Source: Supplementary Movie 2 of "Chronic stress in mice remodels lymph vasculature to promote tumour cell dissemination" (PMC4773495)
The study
The authors examine how stress and sympathetic nervous system signalling relate to lymphatic vessels and tumour cell spread, mainly in mice with breast tumours.

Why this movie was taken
To follow lymph flow in a living animal. Green fluorescent 50 nm carboxylate nanospheres were injected into the left inguinal lymph node of an anaesthetised 8-week-old female BALB/c nu/nu mouse, and the draining lymphatic vessel was imaged by multiphoton microscopy. Top panel: before treatment (control). Bottom panel: after intravenous norepinephrine, 1 mg/kg (called stress in the caption). Readings were paired within each mouse. White circles are not explained; they probably mark one tracked particle per panel. The bright green bands are not named in the caption. The clock runs from 0.00 to 5.28 s over 49 frames (about 0.11 s apart), encoded in real time. Scale bar 20 µm.

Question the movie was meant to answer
Does norepinephrine affect how particles move through the lymph vessel, and if so, how?

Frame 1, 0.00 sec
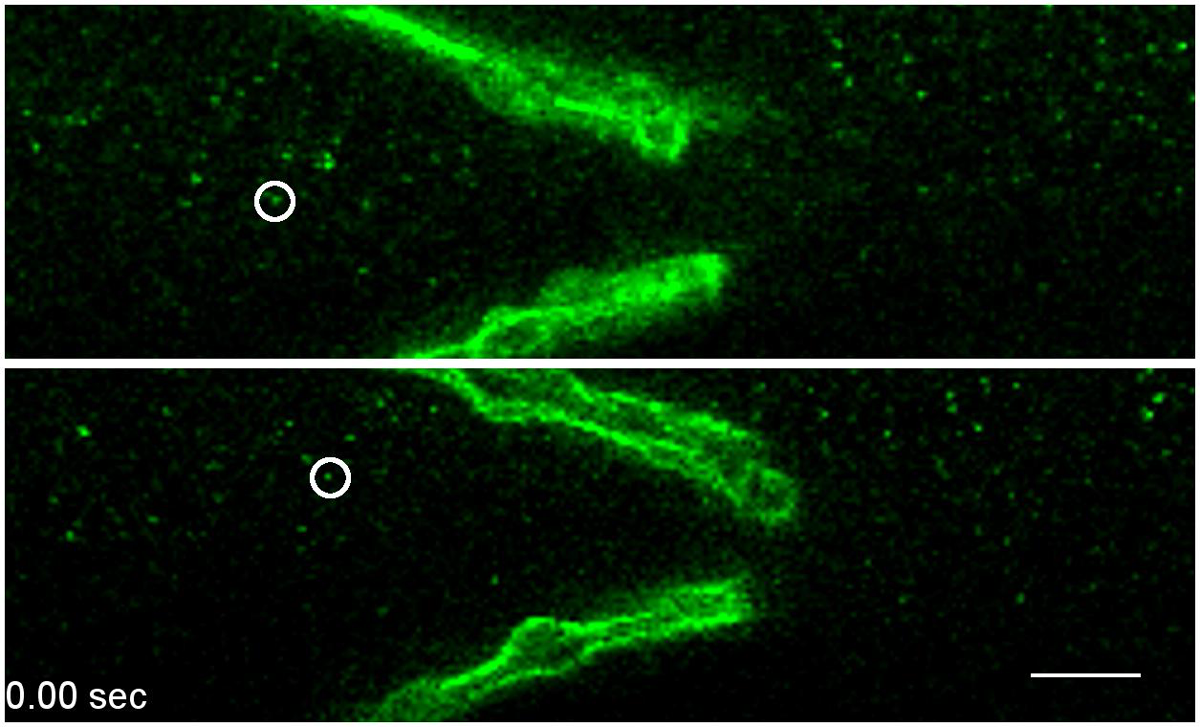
The system is a collecting lymphatic vessel carrying lymph away from the inguinal node, and the two bright bands converging into a funnel are most likely the leaflets of a one-way valve. Such leaflets are endothelial folds over a thin matrix core, and they point downstream, so forward flow here should run from the wide side through the gap between their tips. What makes them bright is not stated; nanospheres stuck to the endothelium are one possibility.

In collecting vessels generally, lymphatic muscle contracts rhythmically, and valves open and close with the pressure difference across them, turning each squeeze into net forward transport. Norepinephrine could change this through adrenergic receptors on the muscle, altering contraction rate, strength or tone, or indirectly through blood pressure and lymph formation. The nanospheres act as passive tracers, so their speed and direction report the flow.

At the start, the valve stands open in both conditions, with leaflet tips separated by roughly 15–17 µm before treatment and 9–13 µm after norepinephrine, depending on where the blurred edges are drawn. That difference may reflect valve phase or focal plane rather than the drug. Nanospheres lie on both sides of the valve, and the circled ones are still upstream; one frame cannot yet show whether lymph is moving.

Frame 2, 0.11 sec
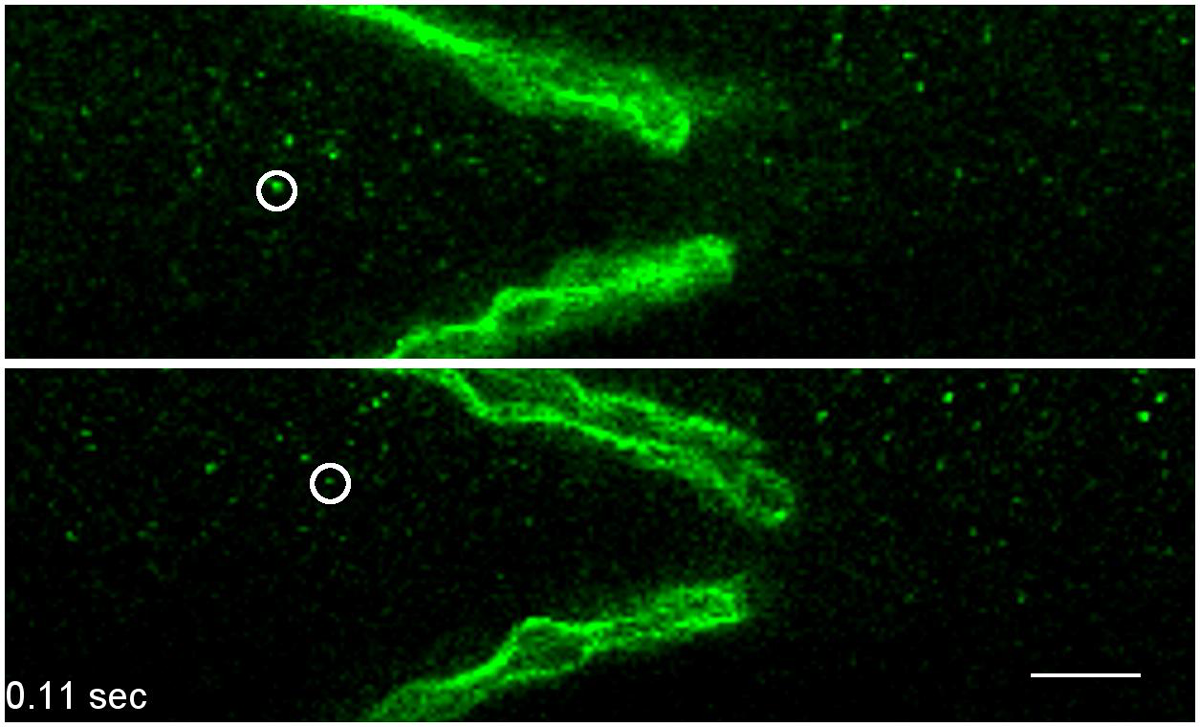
Before treatment, the whole vessel shifts sideways with its surroundings while lymph itself is almost at a standstill. The circled nanosphere moves about 2 µm across the vessel and less than 0.5 µm toward the valve, and neighbouring particles on both sides and both leaflets shift the same way. This is therefore tissue motion, for example with breathing or a pulse, and says nothing yet about flow. After norepinephrine, the leaflets and most particles barely move. The circled particle drifts about 1 µm sideways with no downstream progress; a free 50 nm sphere in water-like fluid would diffuse at least that far in 0.11 s.

Before treatment, the far leaflet shifts about 1 µm more than its partner, narrowing the gap by just over 1 µm. Slight relaxation of the leaflets could do this, but if the image is scanned line by line, as is usual in multiphoton microscopy, a moving valve would be recorded at slightly different moments along its width and look narrowed. Both valves remain open, as expected when little pressure difference acts across them.

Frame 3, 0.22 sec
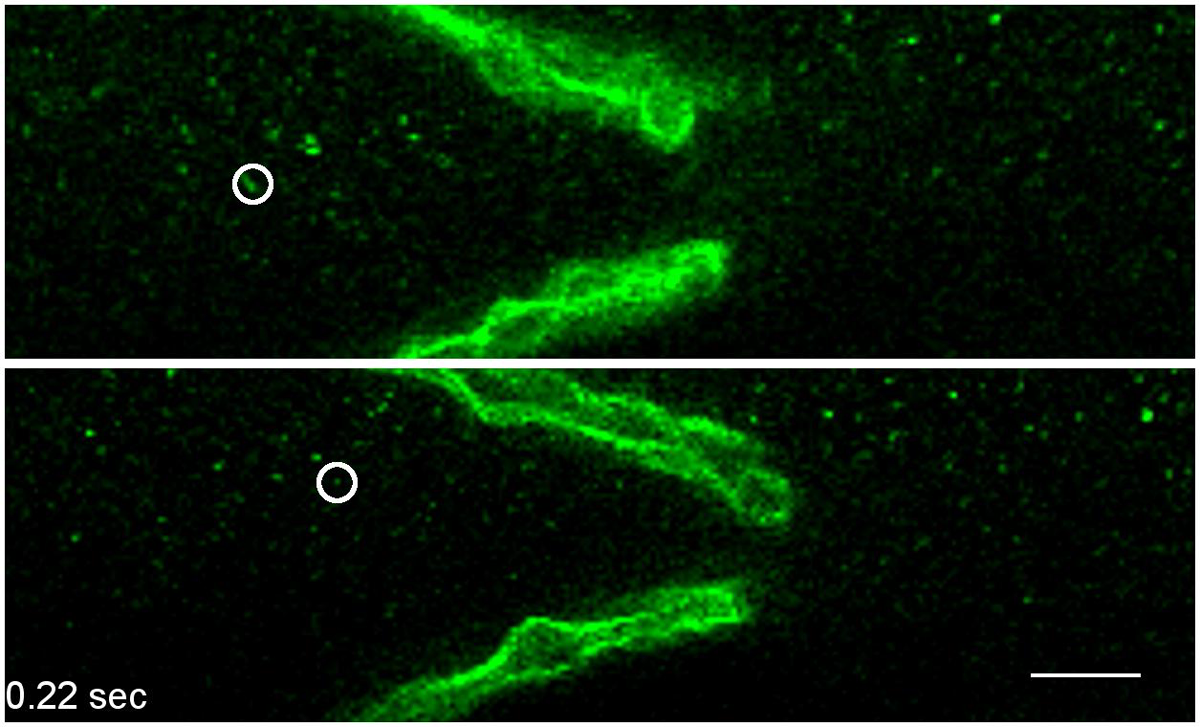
Before treatment, lymph upstream of the open valve now appears to slip backward. The circled nanosphere moves about 4 µm away from the leaflet tips, roughly 40 µm/s, and what is probably a neighbouring particle shifts similarly. The leaflet tips move only about 1 µm, so tissue motion cannot easily explain it. Brief backflow through an open valve is known in collecting vessels, because leaflets need an adverse pressure difference before they shut; that may be the case here. The tips do not close, and the gap regains 1–2 µm, so the earlier narrowing was a passing fluctuation.

After norepinephrine, particles on both sides of a nearly still valve drift together in the forward direction. The circled one advances just over 1 µm and neighbours 1–2 µm, roughly 10–20 µm/s. The shared direction suggests slow flow rather than diffusion alone. The conditions differ here, but they may simply be at different pumping phases, so this is not yet a drug effect.

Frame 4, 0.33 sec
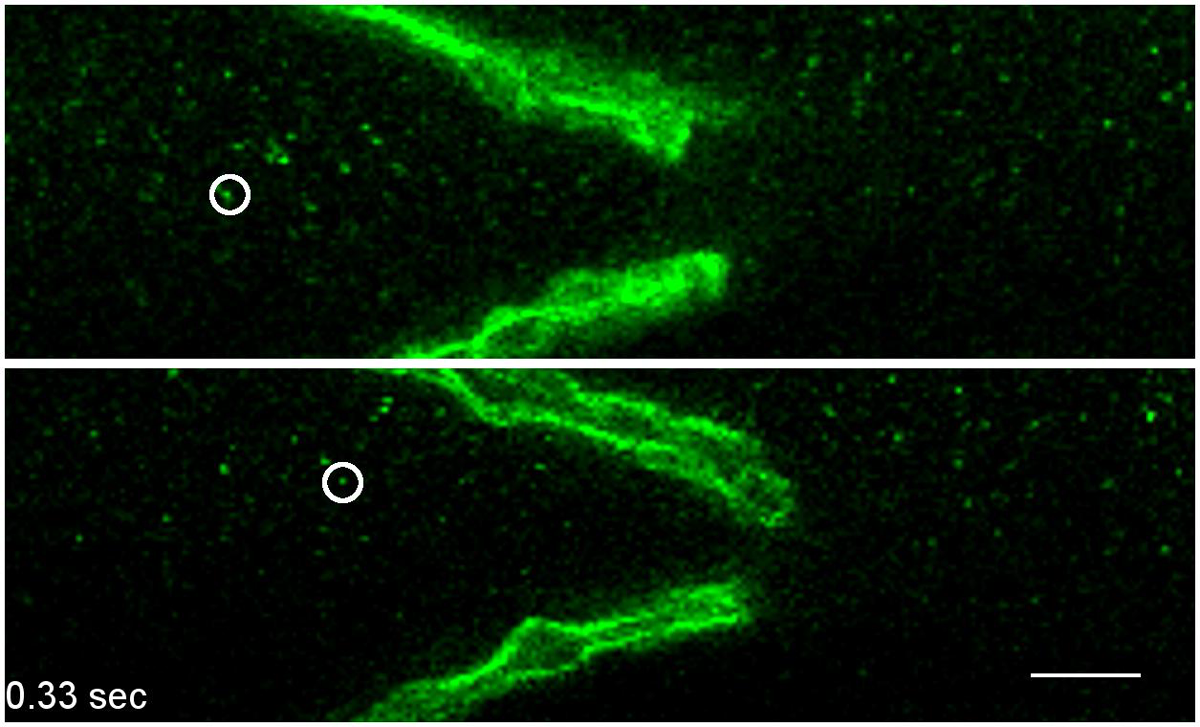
Before treatment, lymph slips further backward as the vessel swings back to its starting position, so the reversal seen last interval was more than a one-frame jitter. Both leaflet tips return sideways together by about 2 µm, ending the brief displacement that began at 0.11 s. The circled nanosphere retreats another 4 µm or so (about 40 µm/s), while most recognisable upstream particles retreat 6–7 µm (about 60 µm/s) and some beyond the valve about 5 µm. The tips move less than 1 µm along the vessel, so the backward component is mostly flow. Since it coincides with the recoil, body movement may be pushing lymph back. The gap changes little, so any adverse pressure has not been enough to shut the valve. The rounded tip of one leaflet becomes a wedge, either by flexing or by leaving the focal plane.

After norepinephrine, lymph continues slowly forward past nearly motionless leaflets. The circled particle and several neighbours on both sides each advance about 1 µm, roughly 10 µm/s, a coherence that favours flow over diffusion. The opposite directions have now persisted, but a difference in pumping phase or body movement remains possible.

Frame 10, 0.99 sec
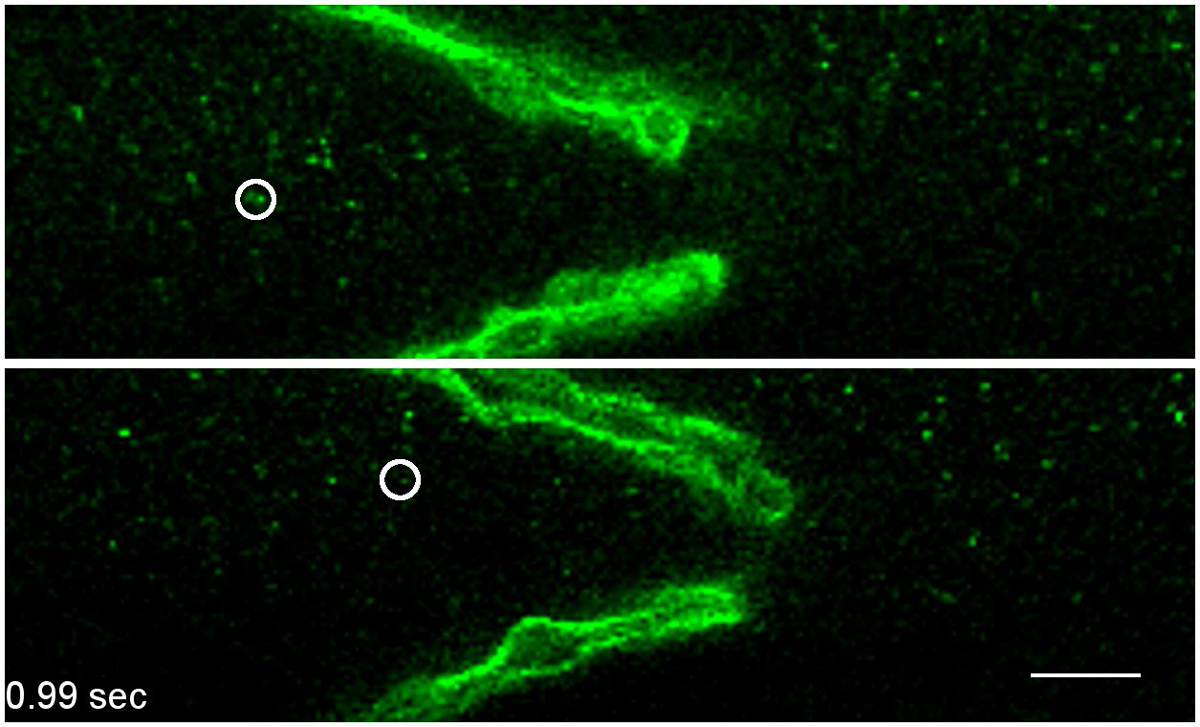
Lymph now flows slowly forward through an open valve in both conditions, so the control backflow was brief, over by the first step of this interval. It was not a sustained reversal, which weakens the contrast in flow direction I drew earlier. Before treatment, the circled nanosphere advances steadily by about 5 µm in 0.66 s (7 µm/s), and a small group nearby moves about 11–12 µm/s. After norepinephrine, the circled particle covers about 10 µm (16 µm/s) in uneven steps, and its neighbour keeps similar pace. Particles closer to the leaflet reach only about 6–7 µm/s, as expected if viscous drag slows lymph near a surface.

The circled particles thus differ about twofold, but speeds overlap across the two lymph streams, so position in the vessel matters as well as any drug effect. The leaflets hold their gaps, near 18 and 12 µm, with no pulse or closure. This gentle flow probably reflects a small, steady pressure gradient rather than a visible contraction.

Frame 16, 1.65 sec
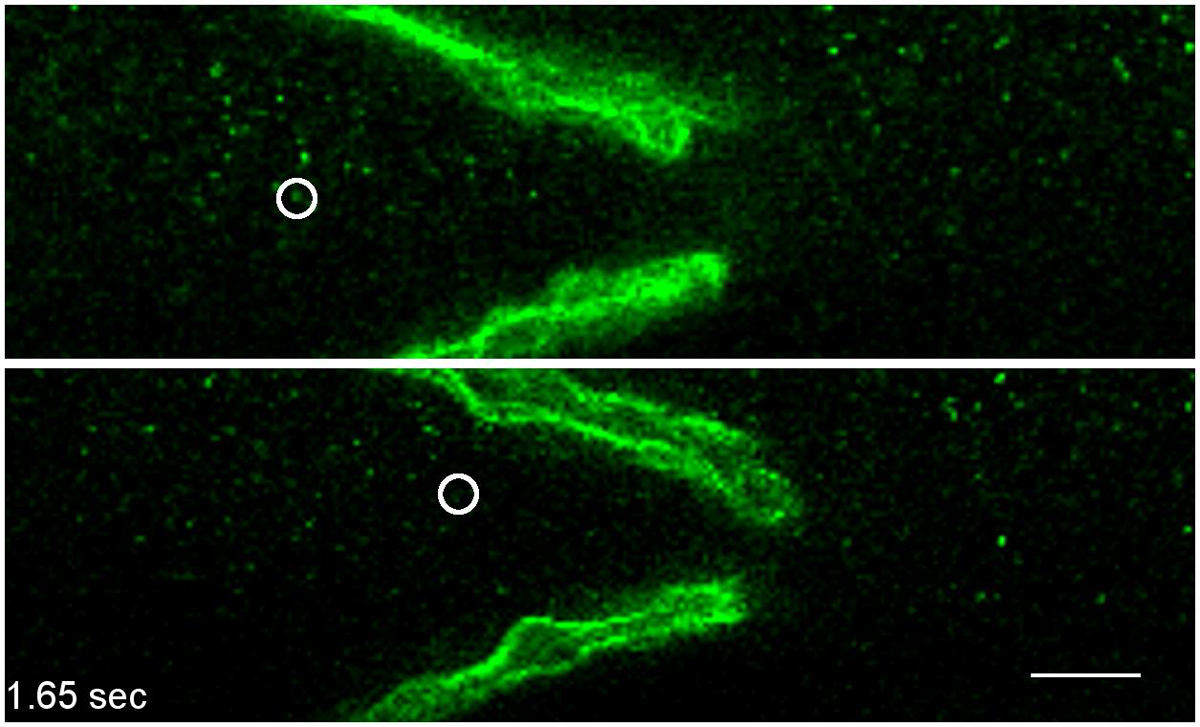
Lymph keeps creeping forward through open, nearly motionless valves in both conditions, with no pulse, closure or return of backflow. Before treatment, the circled nanosphere advances about 7–8 µm (11 µm/s), faster than before. It slows from roughly 14 to 8 µm/s over the interval and its neighbours also slow somewhat, so the forward drive is probably fading slightly. After norepinephrine, the circled particle moves about 11 µm (16–17 µm/s), again unevenly. It is faint, so diffusion and tracking error probably add to the irregularity. Particles beside the leaflet manage only about 5–6 µm/s, supporting the earlier idea of wall drag.

The gap between the circled particles has narrowed to about 1.5-fold, and position may explain part of it. The treated particle is deeper in the funnel and shifting toward its axis, where the narrowing channel should speed lymph up even without the drug. A norepinephrine effect remains possible but is not isolated by this pair.

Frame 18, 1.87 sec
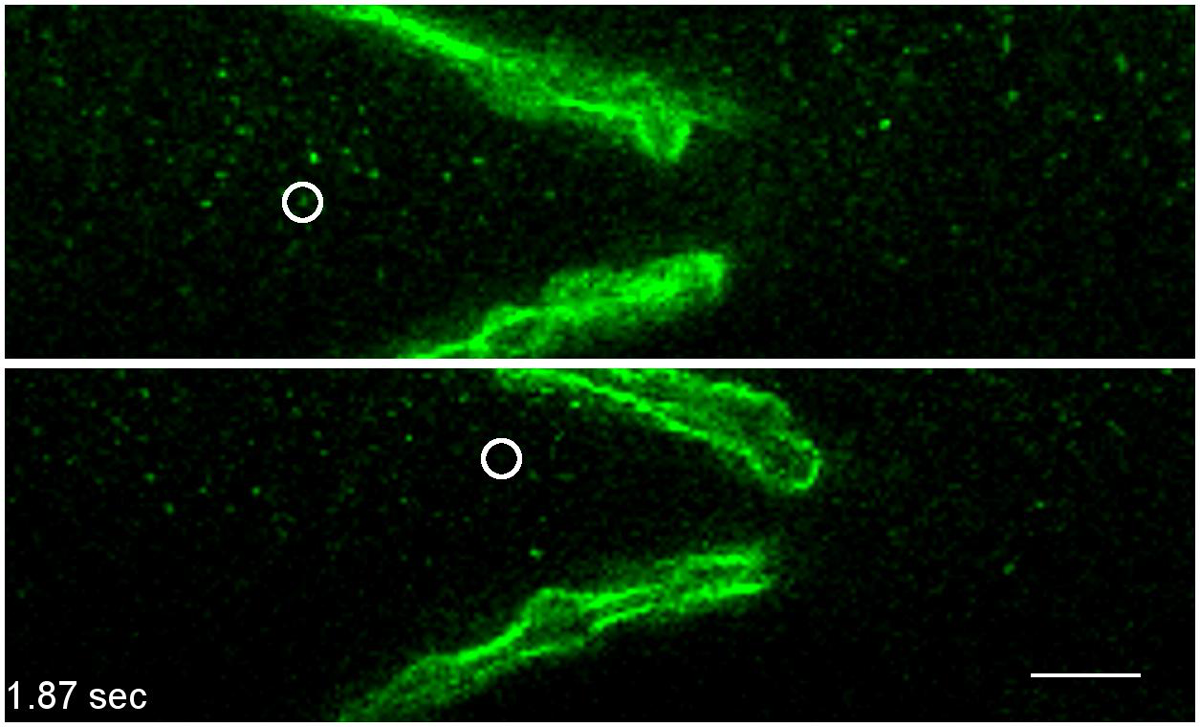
After norepinephrine, the whole valve is suddenly carried along with the surrounding tissue, while lymph keeps moving gently through it. Nearly all of this happens in the last 0.11 s: both leaflets jump together about 4 µm downstream and 5–6 µm sideways, and their gap stays nearly the same. This looks like bodily displacement, perhaps from breathing, although a pull from contraction in a neighbouring segment could do the same. The downstream tip also takes on a sharper loop, probably because the optical plane now cuts it differently.

The circle advances nearly 8 µm, an apparent 35 µm/s, but about half of that belongs to the moving tissue. Relative to the leaflets it gains roughly 4 µm (16–18 µm/s), although its nanosphere no longer stands out from the background. Recognisable upstream particles move with the tissue and gain perhaps 1–2 µm on the leaflets in the last step. Nothing here shows a norepinephrine-driven surge.

Before treatment, the valve stays still and the circled particle slows to about 5 µm/s, with neighbours near 5–9 µm/s. This supports the idea of a fading forward drive.

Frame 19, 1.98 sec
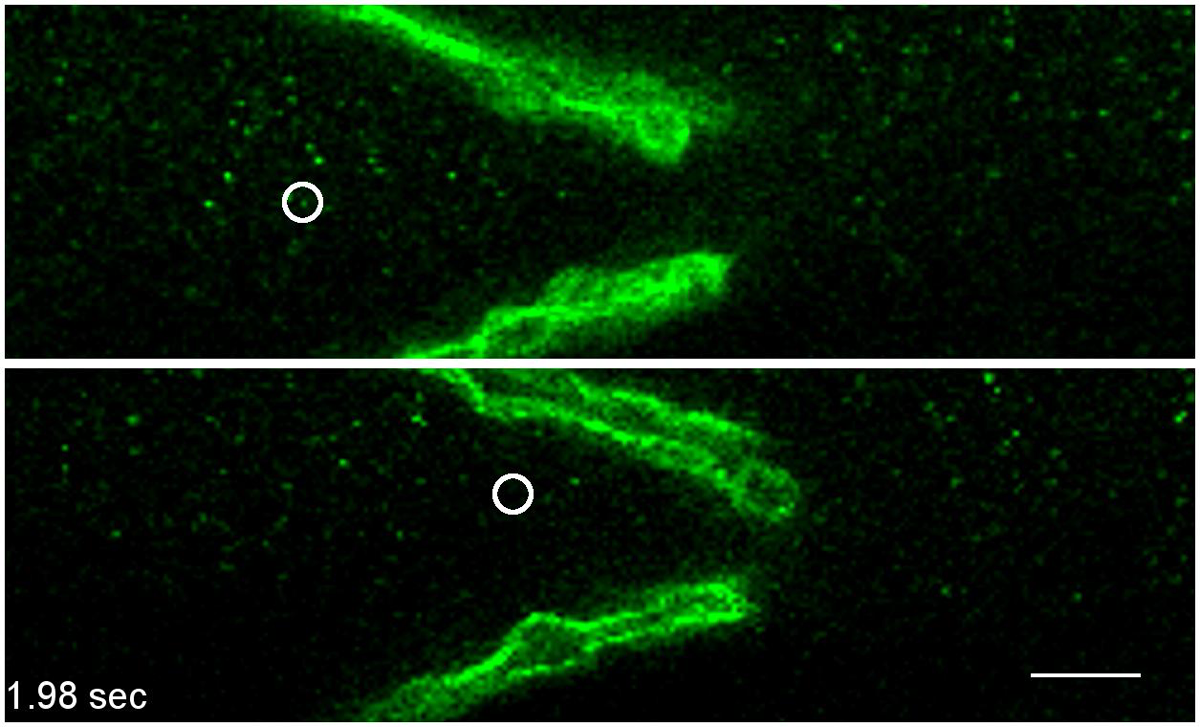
After norepinephrine, lymph is thrown backward as the valve springs back from its jump. Both leaflets return together, about 5–6 µm sideways and 2–4 µm upstream, with their gap little changed, whereas recognisable particles on both sides of the valve move about 10 µm upstream. Lymph therefore slips roughly 6 µm back relative to the leaflets, near 55 µm/s. Over the whole excursion (1.76–1.98 s) particles end about 4–5 µm upstream of where they were, although the valve is back in place. The valve does not close, and a brief push against an open valve can do this: such valves are biased open and let some backflow pass (PMC6650476). A jerk that reverses within about 0.1 s fits a breath or other body movement better than a slower lymphatic muscle contraction.

The circle instead ends about 2 µm further downstream, against its neighbours. No nanosphere can be made out inside it, so it has probably lost its original particle, and its advance is not evidence of faster lymph.

Before treatment, lymph nearly stalls: the circled particle does not measurably advance and neighbours move 1 µm or less, while the valve remains open, consistent with the forward drive dwindling.

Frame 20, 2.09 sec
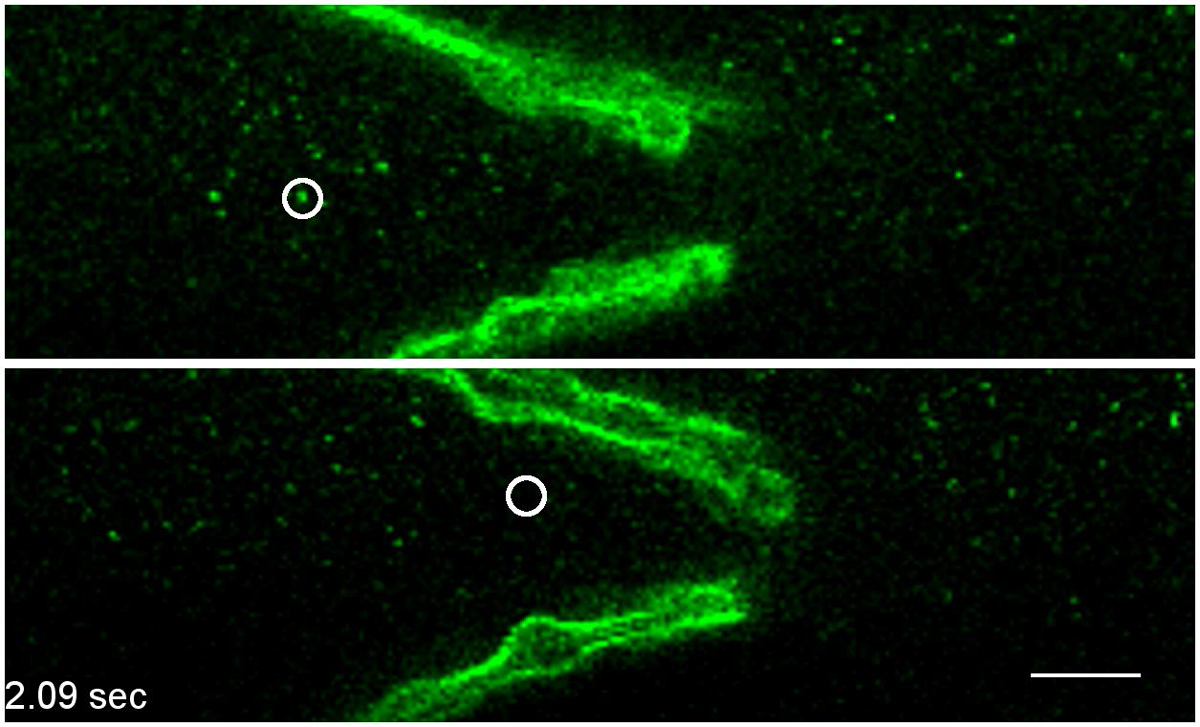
After norepinephrine, the vessel finishes settling after its jolt and lymph comes to rest with it. The leaflets slip back only another 0.3–0.6 µm upstream with the valve still open, and recognisable particles on both sides shift upstream by about the same 0.5–0.8 µm. Lymph thus gains nothing on the valve, and the backward push has ended. The circle still advances about 2.4 µm (roughly 22 µm/s), but no nanosphere can be made out inside it and no visible particle follows it, so I do not read this as flow.

Before treatment, forward flow remains almost stalled. The circled nanosphere moves about 1 µm sideways, matching the leaflets' shift and so mostly tissue motion, while neighbours gain at most about 1 µm downstream. The wide-open valve shows that this pause has not produced a closing pressure.

